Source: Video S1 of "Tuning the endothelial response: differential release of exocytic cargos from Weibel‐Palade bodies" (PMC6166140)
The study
The authors use human umbilical vein endothelial cells (HUVECs) to study how Weibel-Palade bodies, storage organelles holding von Willebrand factor, P-selectin and other cargo, release their content after different stimuli, and what an actomyosin ring does in this. One assay perfuses leukocytes over the endothelial cells.

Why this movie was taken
It is captioned as the rolling analysis of untreated endothelial cells, so apparently no secretagogue and no cytochalasin E. (Video S3 has the same caption, so the exact condition is not fully certain.) A HUVEC monolayer in a flow chamber at 37°C was perfused with buffer at a constant wall shear stress of 0.07 Pa, then with THP-1 leukocytes (0.5 million per ml). Single panel, greyscale, with no fluorescent marker described. Movies for counting lasted 1 min; the frame interval and scale are not given. Many frames in the file are duplicates. The authors counted as interacting those THP-1 cells seen to pause on the monolayer.

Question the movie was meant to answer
How do perfused THP-1 cells behave over untreated endothelial cells, and how many, if any, pause on the monolayer?

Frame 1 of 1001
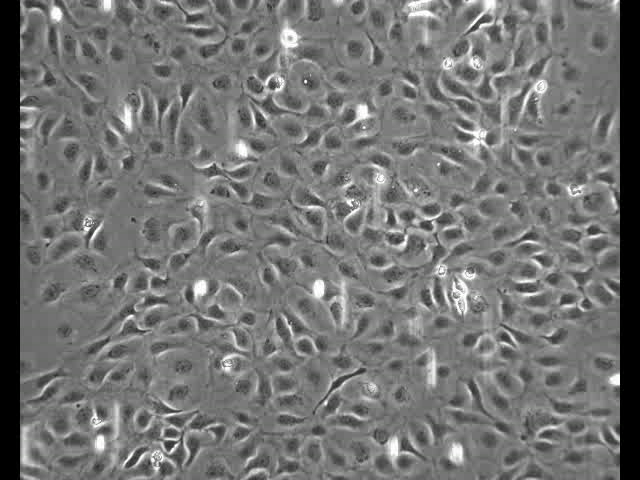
The endothelial cells form a largely continuous sheet of flat, polygonal to spindle-shaped HUVECs with dark nuclei, some widely spread and others tightly packed. They show no common alignment, which fits a culture exposed to flow only briefly. Inside them, too small to see in this label-free view, lie the Weibel-Palade bodies. From other work, a secretagogue drives these to fuse with the plasma membrane, releasing von Willebrand factor and delivering P-selectin to the surface, where it binds PSGL-1 on leukocytes. Those bonds form and break quickly, so under shear a leukocyte slows, rolls or pauses.

Apparently without a stimulus, these cells should keep most P-selectin stored, so the movie probably tests the baseline: how often THP-1 cells are caught by basal release or other adhesion molecules.

THP-1 cells are already passing over the sheet. The brightest bodies, several drawn out along one shared axis, are probably these leukocytes carried by the flow and smeared during the exposure, which suggests free transit rather than capture. Smaller, sharply outlined round cells also sit on the monolayer; they could be arrested THP-1 cells or rounded, dying or dividing HUVECs. One frame cannot separate these, or show any pause; whether each stays, moves or detaches will.

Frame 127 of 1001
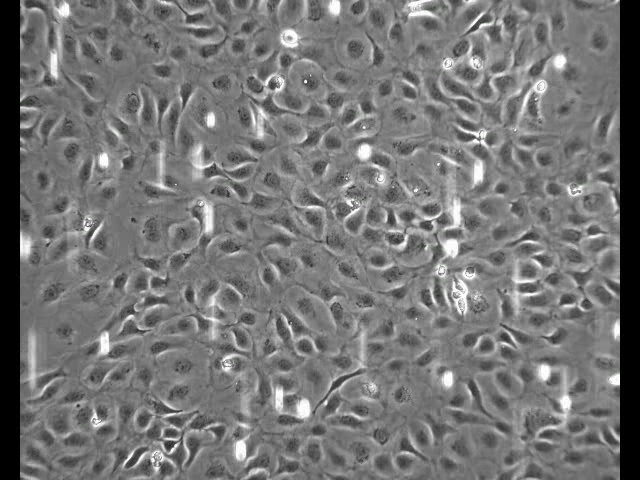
THP-1 cells keep streaming over the endothelium, and none is visibly captured. Each bright leukocyte lies somewhere new at every moment sampled, and no new one settles, so any bonds formed are too few or too brief to hold cells against the shear. This fits a resting endothelium with little surface P-selectin, though a short pause between sampled moments would be missed.

The leukocytes travel at different speeds: some are compact and bright, others long, faint smears along the flow axis. Flow is slowest at the wall, so the compact ones are probably gliding close to the monolayer, where adhesion is possible, while the smeared ones ride higher. Slowness alone therefore does not prove rolling.

The sharply outlined round cells hold their places throughout, so they are firmly attached, probably rounded or dying HUVECs or earlier-adhered leukocytes. One bright body at the field's edge also seems to stay; it was there from the start, so its capture was not seen. The HUVEC sheet is unchanged.

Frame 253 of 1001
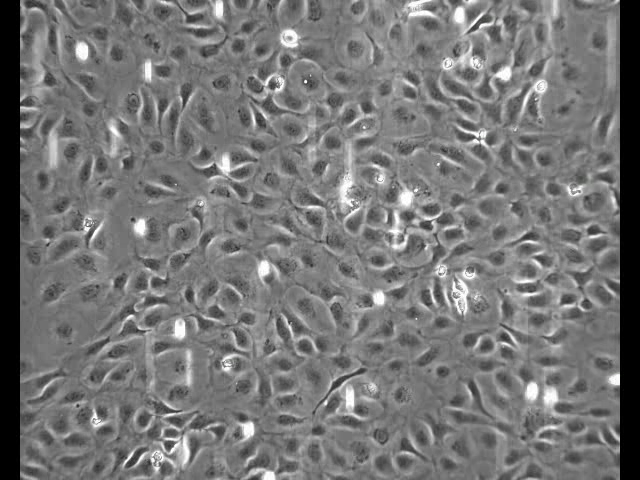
The endothelium still captures no THP-1 cell that I can see. New leukocytes keep arriving and leaving, and none of the bright bodies crossing the sheet keeps its place from one sampled moment to the next. A similar mix of compact and smeared cells is present throughout, so delivery looks steady. Many compact cells are probably travelling close enough to the wall to touch it, so the missing step seems to be bond formation rather than supply. THP-1 cells are known to carry PSGL-1, so too little P-selectin on the HUVEC surface is a plausible cause, though the movie does not show it.

One leukocyte now overlies the granular, rounded cells near the middle of the monolayer; its smeared outline suggests passage, but a single moment cannot exclude a brief pause. The attached round cells and the bright body at the field's edge remain fixed, gathering no lasting leukocytes around them. The HUVEC sheet shows no visible retraction or gap opening.

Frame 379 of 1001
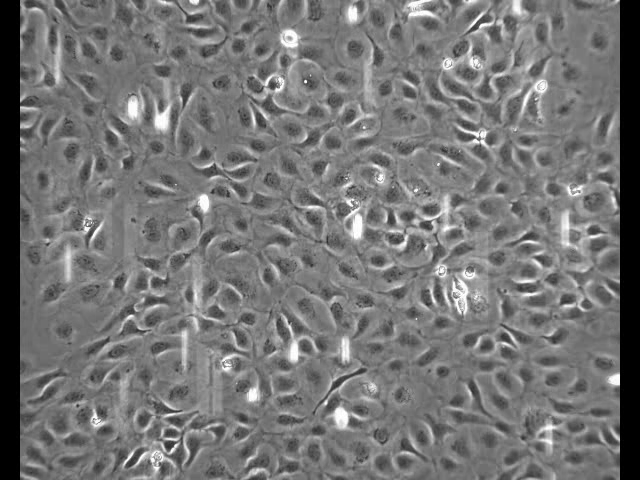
The endothelium makes its first visible catch, and it is brief. Around frame 319 a THP-1 cell that had been gliding a little over one of its own diameters every two frames almost stops beside a small, raised, bright-edged HUVEC among the tightly packed, elongated cells of the lower monolayer. It creeps less than one diameter in about eight frames, where free gliding would have carried it more than four, while other leukocytes stream past, so the flow had not failed. It then leaves and regains its former speed only gradually. That course fits a few short-lived bonds, perhaps to basal P-selectin, although the raised HUVEC may have helped by obstructing the cell.

The round attached cell next to the large, widely spread HUVEC catches nothing: leukocytes near it pass in steady steps, so bright bodies seen there at different moments are successive passers. Elsewhere, compact leukocytes come close together and disperse without any staying. The attached cells and the HUVEC sheet do not visibly change, so baseline capture is low but not zero.

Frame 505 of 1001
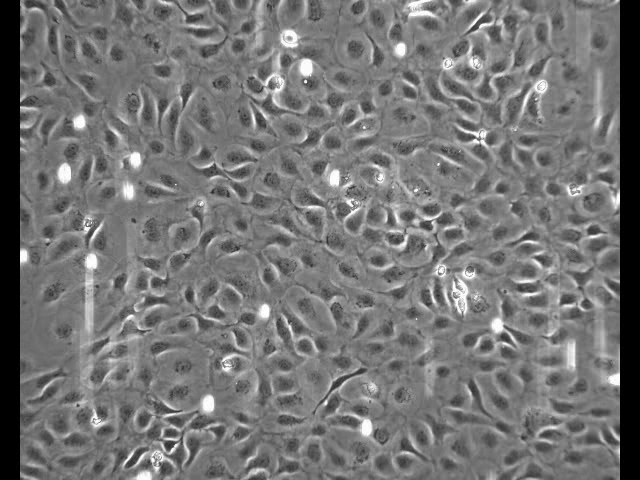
The endothelium retains no newly arrived THP-1 cell in this interval, and the place that briefly caught one now lets others go. Two compact leukocytes follow almost the same line past the small, raised HUVEC among the tightly packed cells, and neither slows there. Catching at that spot is therefore a matter of chance, as expected if few bonds are available, rather than an obstacle that stops every passer.

Leukocytes also keep crossing the large, widely spread HUVEC and its round attached neighbour, at shifting positions across the flow and in even steps, so they are different cells in free transit.

Close groups of leukocytes fare no better. Several come together over the granular, rounded cells near the middle of the sheet, then are gone by the current frame, so neither crowding nor these cells' surfaces produces lasting capture.

Compact leukocytes now outnumber the long smears, probably because more happen to be travelling near the wall. Supply to the surface therefore continues, while firm adhesion remains absent. The previously attached cells and the HUVEC sheet are unchanged.

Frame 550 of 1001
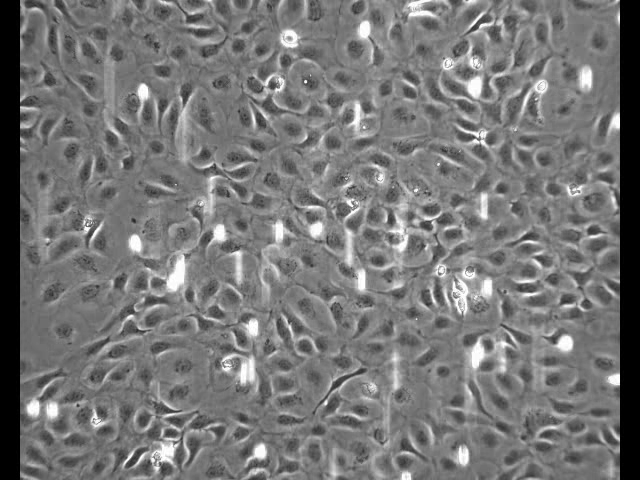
More THP-1 cells are now reaching the endothelium, yet it still holds none of them. Over the last part of the interval, leukocytes crossing the sheet become clearly more numerous, so delivery is less steady than I suggested earlier. Compact, near-wall cells and long, fast smears both increase, which points to a denser stretch of suspension entering the chamber. Capture by the HUVECs would instead leave compact cells accumulating at fixed places, and none does so across the sampled moments.

Some leukocytes now travel as close pairs, and one larger, irregular body beside tightly packed HUVECs may be a small clump or overlapping cells. It appears only at the current moment, so it is not evidence of a pause.

The denser supply gives the resting surface more chances to form bonds, and the lack of retention strengthens the case for weak adhesiveness, probably because little P-selectin is exposed. Contacts shorter than the sampling gaps remain possible. The HUVEC sheet and the previously attached cells are unchanged.

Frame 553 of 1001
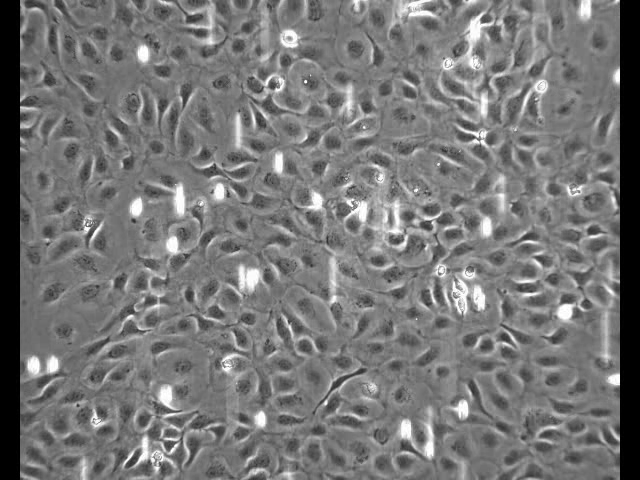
The THP-1 cells glide over the endothelium without stopping, and over these closely spaced moments single cells can be followed. All travel one way along the flow axis in straight tracks. The compact, near-wall cells advance by roughly one to one and a half cell diameters every two frames, each at its own nearly constant speed, while others cover at least twice that. A leukocyte bonding through selectins should slow, jerk or stop, as one did briefly among the tightly packed HUVECs earlier; steady gliding instead fits cells carried by the slow fluid near the wall, with few effective bonds to the HUVECs.

The larger irregular body I noted beside tightly packed HUVECs was not a clump: it separates into two leukocytes, the faster one pulling ahead. In mid-monolayer, a faster cell catches up with a slower one, consistent with cells at different heights overlapping.

The bright body at the field's edge and the HUVEC sheet remain unchanged.

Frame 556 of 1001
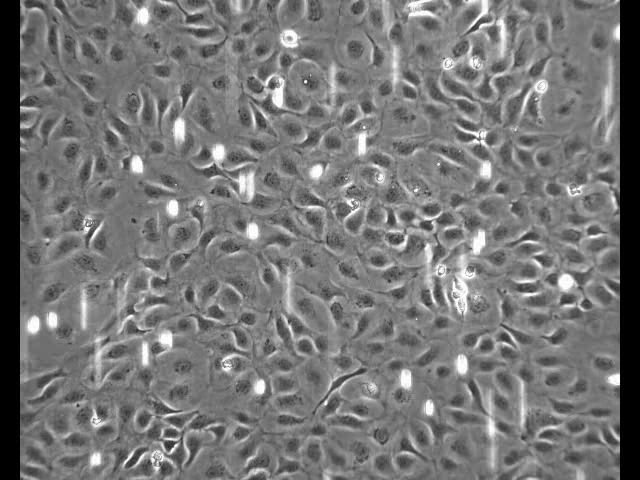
The THP-1 cells keep gliding over the endothelium at nearly constant speeds, and the slowest give strong evidence against effective bonding here. Three compact leukocytes over widely separated HUVECs each advance by almost the same distance, a little over one cell diameter per step, in both steps. Selectin bonds, which form and break at random, should make their speeds uneven; a shared slow speed more likely reflects the flow right beside the wall.

In mid-monolayer, the faster leukocyte completes its overtaking and pulls ahead at about twice the speed of its neighbour. They were probably at different heights, and the passage shows no sign of leukocyte-to-leukocyte tethering.

Another THP-1 cell now reaches the round attached cell beside the large, widely spread HUVEC, arriving steadily from upstream at more than two diameters per step, without slowing on its approach. No mobile leukocyte followed here stops, and the HUVEC sheet is unchanged.

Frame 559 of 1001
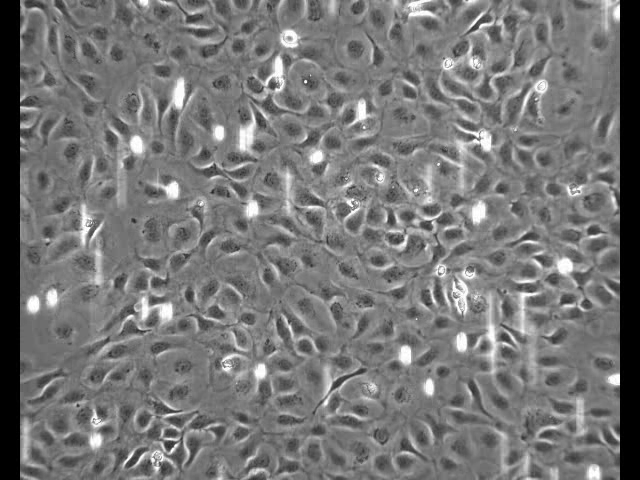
The THP-1 cells keep gliding over the endothelium without stopping, and this interval tests whether a raised cell can catch one. The leukocyte that had reached the round attached cell beside the large, widely spread HUVEC passes it by more than one cell diameter in this step. The raised cell therefore neither holds this leukocyte nor halts it by disturbing the flow.

The slowest leukocytes, including a compact one in mid-monolayer, still move about one cell diameter downstream, while others cover two to three and the long smears go farther still. This graded range fits cells carried at different heights in the shear flow. Brief bonds could be slowing the slowest, but one step cannot distinguish that from simple closeness to the wall.

I see no mobile THP-1 cell pause. The fixed body at the field's edge and the HUVEC sheet are unchanged, consistent with a weakly adhesive resting surface.

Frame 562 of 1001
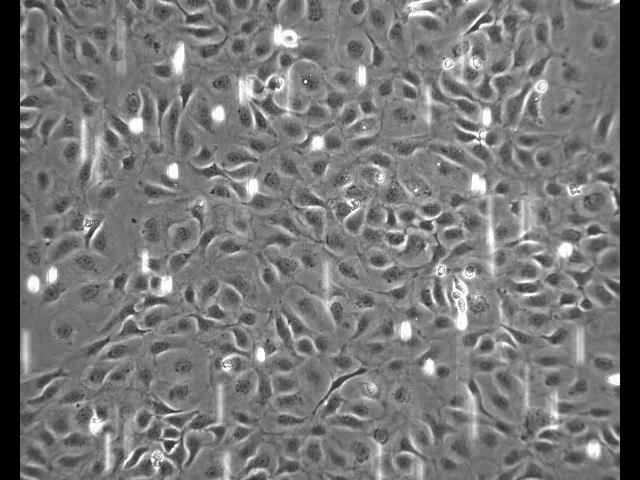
The THP-1 cells complete another step over the endothelium with none pausing, and the slowest again give the useful evidence. The compact leukocyte in mid-monolayer, flagged earlier as possibly slowed by brief bonds, advances about one cell diameter once more. That repeated pace favours steady transport beside the wall over a stop-and-go interaction, though bonds shorter than a step would be averaged out.

Over the sparse, widely spread HUVECs, two leukocytes that were level separate, one moving nearly twice as far as the other, while a neighbouring pair upstream stays nearly level. Cells over the same patch of endothelium thus keep different speeds, which probably reflects height in the shear flow more than local adhesiveness.

The leukocyte that passed the round attached cell beside the large HUVEC travels on at over two diameters, so it was not left tethered. Another now meets the upstream end of the attached chain of round cells; whether it is held there cannot yet be judged. The monolayer is unchanged.

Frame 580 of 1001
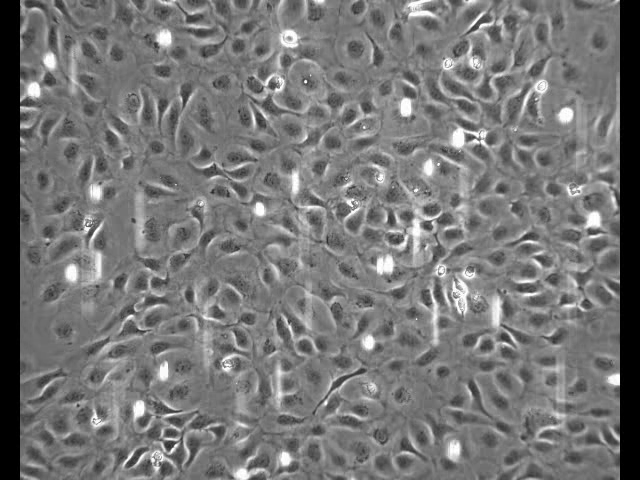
The THP-1 cells still glide across the endothelium without being caught, and the one pending case is settled. The leukocyte that met the attached chain of round cells passes over it, slowing only slightly, and continues well downstream, so that raised obstacle neither holds it nor leaves it tethered.

Leukocytes followed through the whole interval keep their own pace from step to step, whether slow or fast. The slow compact leukocyte in mid-monolayer again moves at an almost constant speed, about one diameter every two frames, without stop-and-go behaviour. Cells forming and losing bonds at random would not stay so even.

Near the dark, spindle-shaped HUVEC, a closely spaced pair overtakes a slower leukocyte. The slower one never stops, but its speed rises by about a third after it passes the granular round cell beside the spindle. It may have been lifted slightly into faster fluid or lost a weak contact; the movie cannot tell which. The HUVEC sheet is unchanged.

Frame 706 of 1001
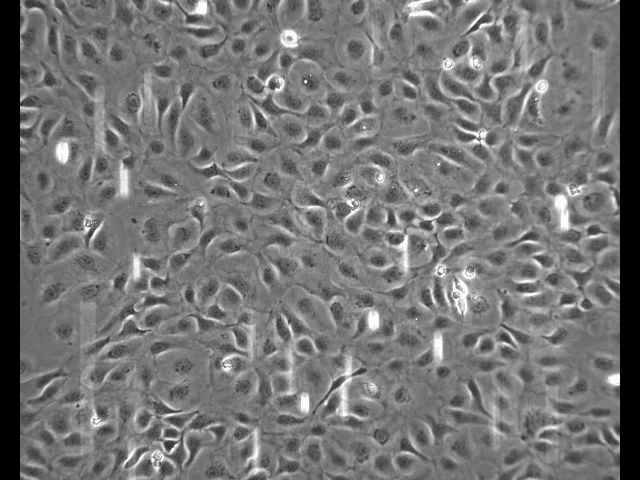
The endothelium lets the denser batch of THP-1 cells pass without keeping any of them. Compact, near-wall leukocytes fall progressively, from about twenty in view at the start of the interval to about ten or fewer by its end, while long, fast smears persist. The near-wall supply has therefore really thinned.

This thinning works as a natural washout. Any leukocyte held by the HUVECs should stand out as a new fixed body, yet the only bodies that keep their places are those present from the start. So the earlier rise in compact cells reflected delivery rather than accumulating adhesion. Leukocytes also cross the spot among the tightly packed HUVECs where one was caught earlier, without slowing.

One near-wall leukocyte does slow, around frame 601, as it squeezes past the dark and round attached cells beside the large, widely spread HUVEC: its speed drops to about a third for one step, then recovers over several. It never stops. The raised cells probably impede it, although a very short bond could act in the same way. The unchanged sheet remains consistent with little exposed P-selectin, which is not measured.

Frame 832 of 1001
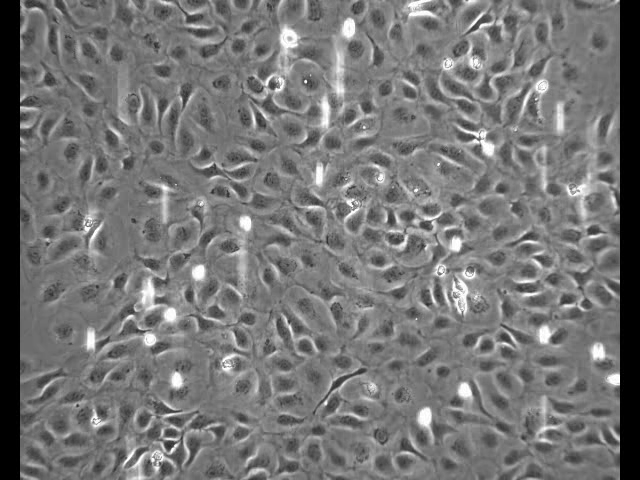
The endothelium catches a second THP-1 cell, and the pause begins just before the current frame. Two leukocytes glide in side by side at about one diameter every two frames. Above the tightly packed, elongated HUVECs in the lower monolayer, one of them almost stops and shows a crisp rim and bright centre, while its partner carries on at its former pace. A sharp outline means the cell barely moves during the exposure, and the partner's progress shows that the flow has not slowed. Later frames must show whether it stays, creeps or is released.

A few bonds are probably resisting the shear, perhaps through basal P-selectin or another adhesion molecule; the movie does not identify which. The spot lies little more than two diameters upstream of the place where a leukocyte paused earlier, so this patch may be more adhesive than its surroundings, although another near-wall leukocyte crossed it unslowed in this interval.

Near-wall leukocytes are abundant again after the sparse stretch, and otherwise group and disperse without capture. The HUVEC sheet is unchanged, so capture remains rare.

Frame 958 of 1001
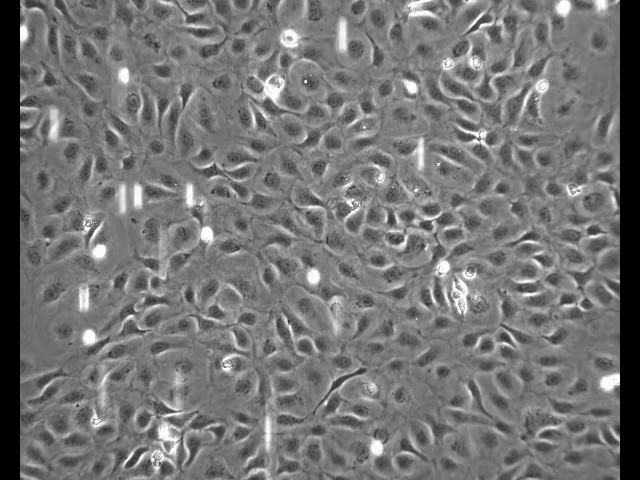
The endothelium holds its second catch briefly and then releases it. The crisp-rimmed THP-1 cell creeps, slips forward at about half its free speed, and from about frame 845 to 853 stops almost completely beside the small, raised, bright-edged HUVEC. In about twenty-four frames it covers under three diameters, where its partner covers about ten. It then pulls away at nearly its original speed. Stop, slip, stop and release in one cell is what short-lived selectin bonds would produce, so I read this as a true transient interaction rather than arrest.

The second stop lies within half a cell diameter of the earlier pause near frame 323. Two stops at one place among many free transits suggest a local feature, such as a patch of adhesion molecules or the raised HUVEC itself; this movie cannot separate these.

Another near-wall leukocyte drops to about a third of its speed for two steps upstream of the attached chain, and slows again alongside it, but never stops. Leukocytes then become numerous and thin out, and none remains as a new fixed body. In the current frame, one overlies the round attached cell beside the large HUVEC and is not yet a pause. The sheet is intact.

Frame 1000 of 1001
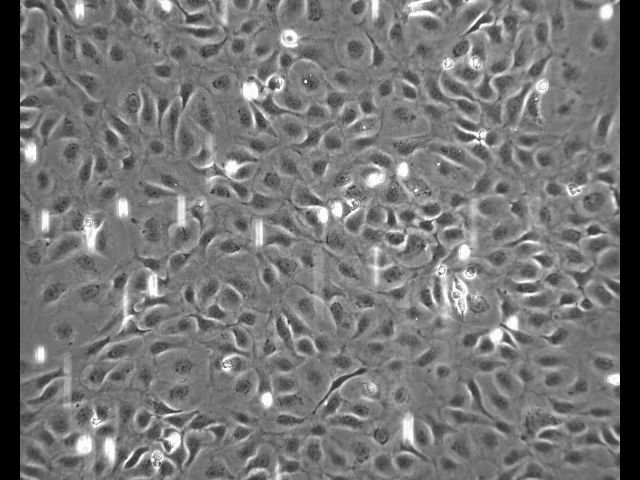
The endothelium ends the recording without retaining any newly arrived THP-1 cell. Both pending contacts resolve as transits: the leukocyte over the round attached cell beside the large HUVEC moves on at an even pace, and the one at the end of the attached chain is also gone, exposing the same fixed cells beneath. Another near-wall leukocyte then slows alongside the chain, to about half its speed or less, but never stops and moves on. Leukocytes passing there have slowed before, so the raised cells probably impede close passers without holding them.

Bright leukocytes recur near the curved, bright-edged HUVECs in the upper monolayer, but at different positions across the flow, so they are successive passers. Another nears the round attached cell as the movie ends, still moving steadily.

Delivery stays high, with compact and smeared cells together, so lack of supply does not explain the low capture. Over the whole movie I find two clear pauses, both brief and both at nearly the same spot among the tightly packed HUVECs, and no lasting arrest. The intact sheet thus behaves as a weakly adhesive baseline, probably with most P-selectin still stored in Weibel-Palade bodies; neither that nor actomyosin is visible here.

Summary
A leukocyte pauses on endothelium when selectin bonds form fast enough to resist shear. In other work with THP-1 cells and HUVECs, histamine drives Weibel-Palade body release, and the extra adhesion caused by increased release depends on P-selectin [PMC4238739]. Here the apparently unstimulated HUVECs stayed an intact, weakly adhesive sheet from frame 1 to frame 1000. They caught two THP-1 cells briefly and kept none. Clock times cannot be given because the frame interval is unknown.

Leukocytes streamed past throughout. Long smears were probably cells high in the flow, and compact cells probably travelled close to the wall. Near-wall supply rose around frames 550–600, fell to about half or less by frame 706, and recovered by frame 832. Nearly all near-wall cells glided one way at almost constant speed, typically one to one and a half diameters every two frames. One paused at about frames 319–327. Another almost stopped at about frame 829, slipped forward, stopped again at frames 845–853, and then pulled away. Some passers slowed beside attached round cells without stopping. The round cells attached from the start remained attached.

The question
THP-1 cells mostly passed over the untreated endothelium without stopping. I count two that clearly paused, at frames 319–327 and 829–853, and no lasting arrest. Roughly 200 slow, near-wall leukocytes crossed the middle of the field, so about one in a hundred of these paused. Frames 829–855 show the interaction most clearly, because a partner arriving alongside carried on while the caught cell stopped.

The movie answers the question well for pauses longer than a few frames. Shorter contacts, seen only as brief slowing, cannot be counted with confidence. Low surface P-selectin is a plausible cause but was not measured. The untreated condition is not fully certain: the other recording with the same caption shows more pauses and one arrest that lasts to its end.

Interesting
1. Both pauses centred on one spot, within half a cell diameter, beside a small, raised HUVEC among tightly packed cells, while other near-wall leukocytes crossed that lane unslowed. I am confident of the coincidence, but with only two events it could be chance. The spot might be a patch of surface P-selectin from local release, or simply a raised cell in the path. Staining surface P-selectin and von Willebrand factor after the run, or repeating it with P-selectin blocked, would separate these.

2. Round cells attached from the start withstood the shear, yet held none of the passing leukocytes; a few near-wall passers slowed to a half or a third of their speed beside them. They could be dying HUVECs or earlier-adhered THP-1 cells. I am sure they persist, but not what they are. CD45, VE-cadherin and annexin V staining would identify them.

3. The slowest free THP-1 cells shared a nearly constant pace. This probably marks free motion beside the wall, but very brief bonds could contribute (moderate confidence). Blocking P-selectin or PSGL-1, and comparing speeds with the calculated free-flow speed near the wall, would separate these.

